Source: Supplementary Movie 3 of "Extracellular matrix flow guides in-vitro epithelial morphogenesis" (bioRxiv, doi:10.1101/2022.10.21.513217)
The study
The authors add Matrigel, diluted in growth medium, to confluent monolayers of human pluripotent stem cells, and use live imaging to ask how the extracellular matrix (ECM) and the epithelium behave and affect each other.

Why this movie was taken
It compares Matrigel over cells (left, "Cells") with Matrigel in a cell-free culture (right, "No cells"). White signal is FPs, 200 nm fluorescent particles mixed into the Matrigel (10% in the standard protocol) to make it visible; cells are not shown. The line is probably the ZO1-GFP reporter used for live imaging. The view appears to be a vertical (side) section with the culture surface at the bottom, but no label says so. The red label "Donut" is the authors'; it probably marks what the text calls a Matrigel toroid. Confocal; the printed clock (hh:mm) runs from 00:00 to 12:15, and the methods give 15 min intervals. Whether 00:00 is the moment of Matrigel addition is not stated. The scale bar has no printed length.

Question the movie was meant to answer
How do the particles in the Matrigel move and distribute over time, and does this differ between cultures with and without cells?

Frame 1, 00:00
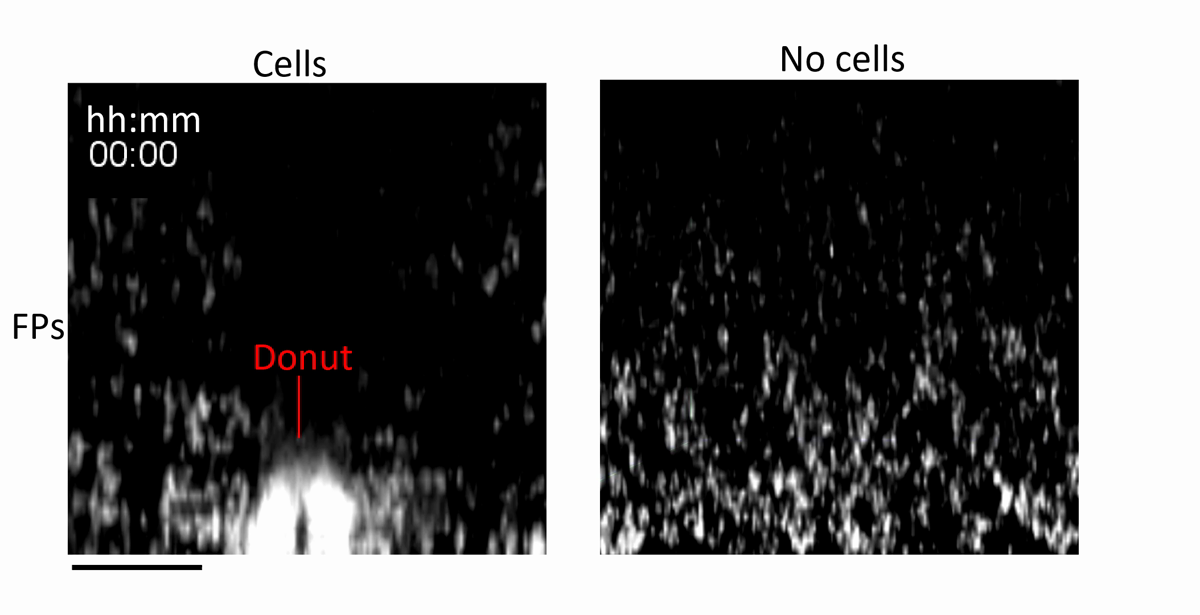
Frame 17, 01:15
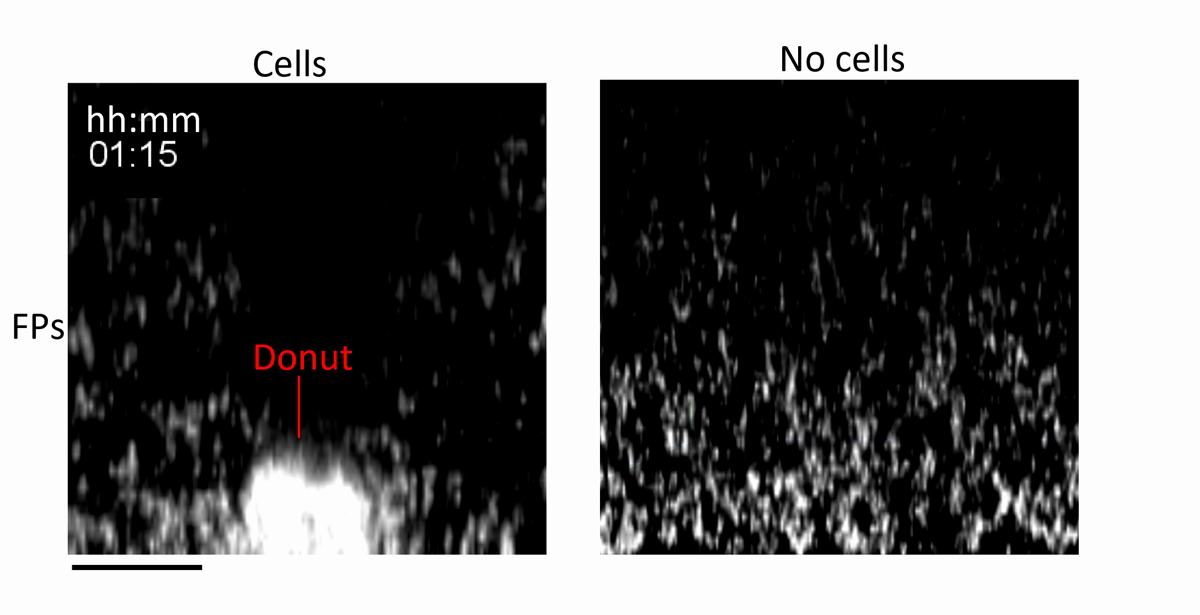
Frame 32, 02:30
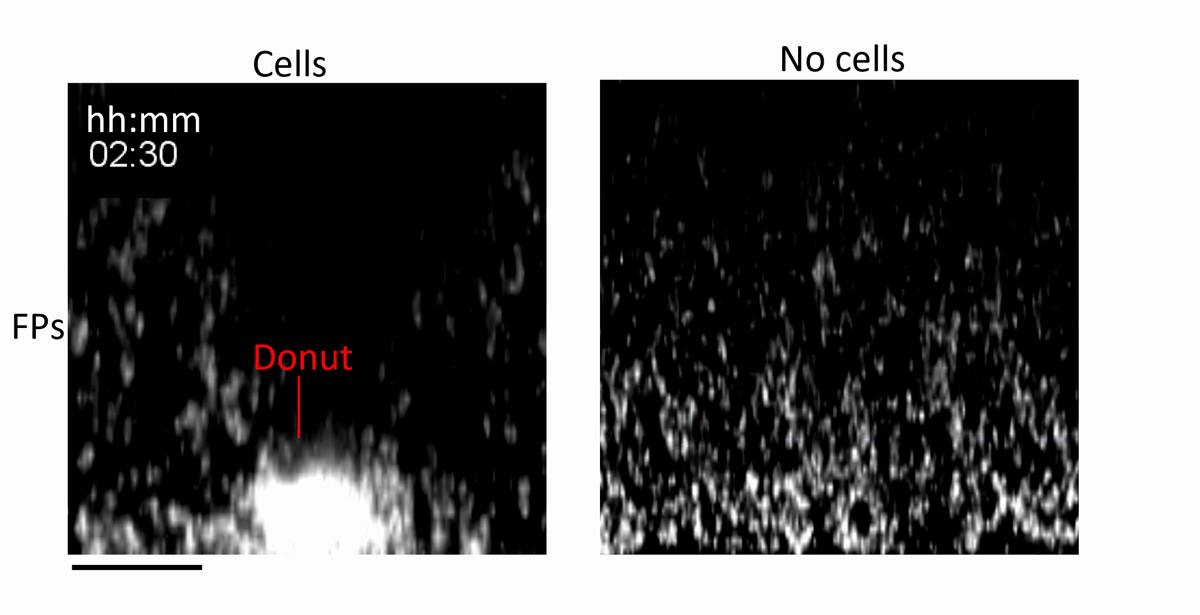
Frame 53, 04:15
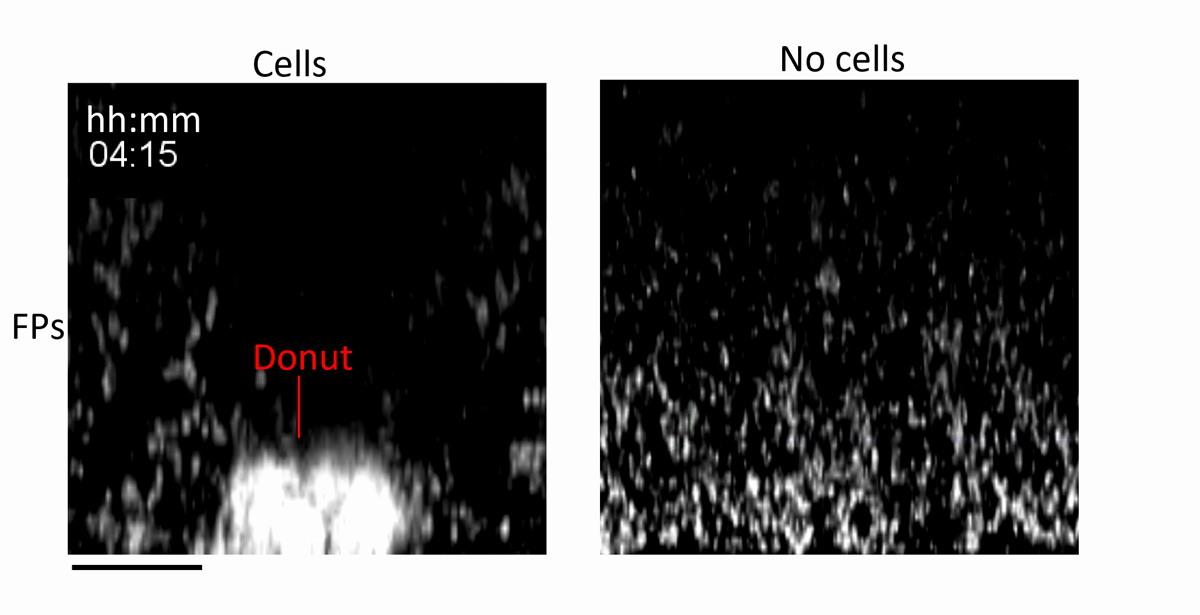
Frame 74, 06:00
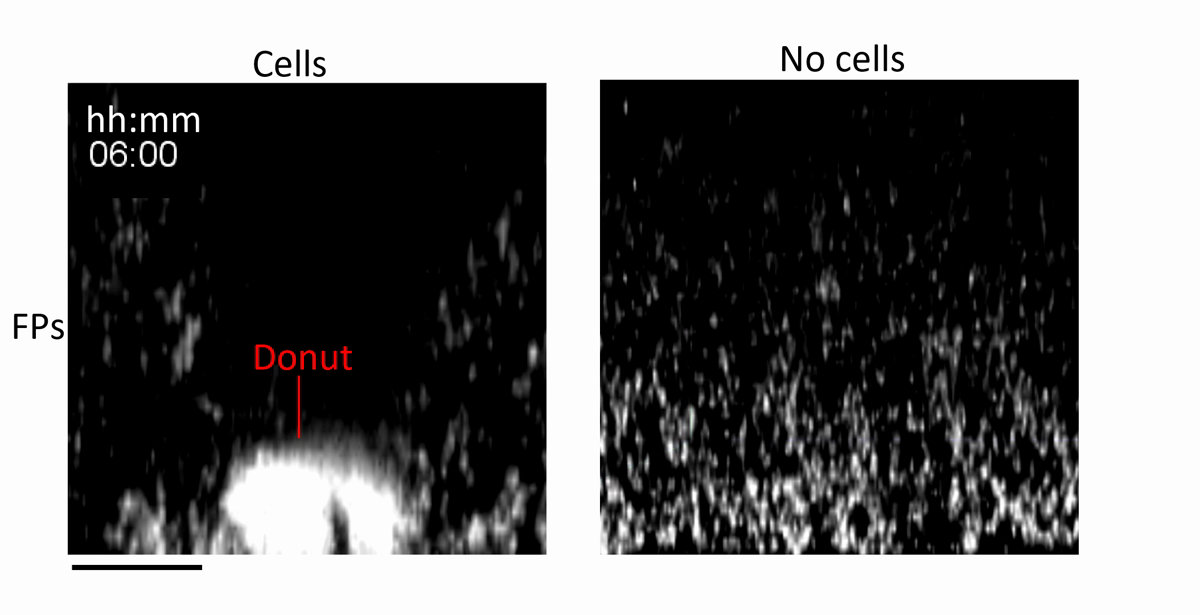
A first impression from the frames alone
The toroid's hole drifts steadily one way, and reappears on the same track after hours of being invisible. Seen: the gap sits under the label pointer at 00:00, slightly to one side of it at 01:30, further at 04:15, further again at 06:00, and well past it by 09:30 to 12:15. The total is by eye about half the starting core width, with a brief reversal near 08:15. The 04:15 slit lies about where the 00:00 to 01:30 drift would have carried the earlier one. Inference: this favours one persistent hole hidden by saturation or by the plane from about 02:00 to 04:00, over closure followed by a new opening. The toroid may therefore be a travelling structure anchored to moving cells. Simple stage drift is unlikely, because early basal clumps on the leading flank and upper clumps on the other side move the opposite way. An oblique section through a slowly shifting ring could mimic the drift.

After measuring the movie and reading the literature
A matrix ring's hole drifts, vanishes and reopens
In one ring of gel gathered by stem cells, the dark hole moved sideways by about half the clump's starting width in 12 hours, but it was invisible for over two hours in the middle, so the movie cannot show whether it is one travelling hole or an old one that closed and a new one that opened.

Three tests that the strongest claim needs could not be run: a dish-fixed mark, the cell channel and an unsaturated 3D stack. What follows concerns one toroid.

Stem-cell sheets covered with dilute Matrigel sweep the matrix into rings over small cell domes. The first reader saw the hole of one ring drift steadily, disappear and return on the same path, and proposed one persistent hole in a travelling ring.

The drift is there in 1 of 1 toroid. The basal gap moves 55 pixels in 12 hours, 0.55 of the starting core width, and 3 of 3 height bands give the same late rate. It is not steady: the rate varies between windows, it reverses from 7:00 to 8:15, and it is nearly flat after 10:00. A rigid shift of the whole panel does not fit, because upper particles on both sides go the other way and lower particles converge. Those particles flow, however, and the short-term wobble is shared with them (r=0.55). Core edges move with the gap, but the core as a whole correlates with only 5 pixels of net shift. Uneven widening is therefore a better description than travel.

The claim of one hidden hole is undecided. From 2:00 to 4:00 no reproducible central dip remains, but the display is saturated. Extrapolation misses the new slit by 10 pixels in the basal band and fits in the upper band, which has only four points. The first gap fades from the top down, and the second appears as an oblique opening linked to a separate roof notch, which suggests remodelling. By eye, a roof notch also moves the opposite way, which could mean a tilted ring passing through the slice. No sudden plane change is seen in the upper background, though one lower flank is least correlated at that step.

In Movie 2, 1 of 1 ring drifts with its hole, but the hole does not vanish after about 7:45; dish drift there was not measured. Supplementary Figure 5, read by eye, shows 5 of 9 matched toroids shifting in differing directions, two pairs becoming single and two holes nearly closing later. Figure 1d shows a ring whose hole stays open. The passages retrieved do not discuss these changes. Other figures, including Fig. 3, were not opened and no calls remain.

Conclusion: seen, a modest and uneven hole displacement with a two-hour gap. Most likely, ordinary local remodelling of the ring. Untested: cause, anchoring to cells, and whether the hole persisted. Nothing is claimed for toroids in general.

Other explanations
1. For the 2:00-4:15 step only: closure and re-opening (about 50%). For: top-down fading; no trace for over 2 h; oblique opening joined to a separate roof notch; basal-band extrapolation misses by 2.3 SE. In Supp. Fig. 5, by eye, 2 holes open at 18 h are nearly shut at 24 h. Against: saturation can hide a thin gap; the upper-band extrapolation fits (256); Movie 2's hole never closes after about 7:45.
2. Fusion of neighbours or a second hole entering the plane (about 15%, part of 1). For: 2 two-hole pairs at 12 h look like single-hole toroids at 18 h in Supp. Fig. 5 (by eye). Against: only one basal gap is clearly seen at a time here.
3. Tilted ring sliding through a fixed slice as main cause of the drift (about 25%). For: roof notch and basal gap move in opposite directions. Against: no plane jump at 4:00-4:15 in the upper background (correlation 0.78 and 0.90; means 0.80 and 0.77), but the lower-right flank is at its minimum then (0.40). Slow sliding is not excluded.
4. Stage drift or gel sway as main cause of the net movement (about 10%). Opposed by the opposite flank motions, supported by the shared wobble.
5. The dark gap is the cell dome inside the ring, as Fig. 1a draws it. This is about identity, compatible with 1-4, and untestable without cells.

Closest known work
Nearest: source preprint 10.1101/2022.10.21.513217 (opened; no PMC id found). Same system; Supp. Fig. 5 already displays displaced, merging and shrinking rings without comment. What is left as new is only the frame-by-frame track of one hole, its two-hour invisibility and its off-centre re-appearance.
PMC10646563 (passages opened): Matrigel on human telencephalic organoids alters polarity and morphology; no moving matrix rings in the passages read. Not close.
PMC11599270 (listing only): commentary citing Palmquist et al. 2022 on reciprocal cell-matrix dynamics; a lead only.
PMC4149355 (listing only): MDCK sheets fold and migrate under a collagen overlay; cells, not a matrix ring, move.
Ten searches of open PMC titles and abstracts found no report of drifting or closing matrix-ring holes.

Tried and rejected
Low-threshold gap finding picked up edge clumps at early times; saturated-core edges were used instead. Roof-notch detection stuck to the right edge before 3:15, so that motion is by eye. Movie 2 fiducial tracking locked onto the image border, and its background measurement crashed. No micrometre rates are given because Movie 3's bar is unlabelled. Stillness of the No-cells panel was dropped as evidence against stage drift, since it is another culture. 00:00 already shows a mature core, so it is probably not Matrigel addition (inference).

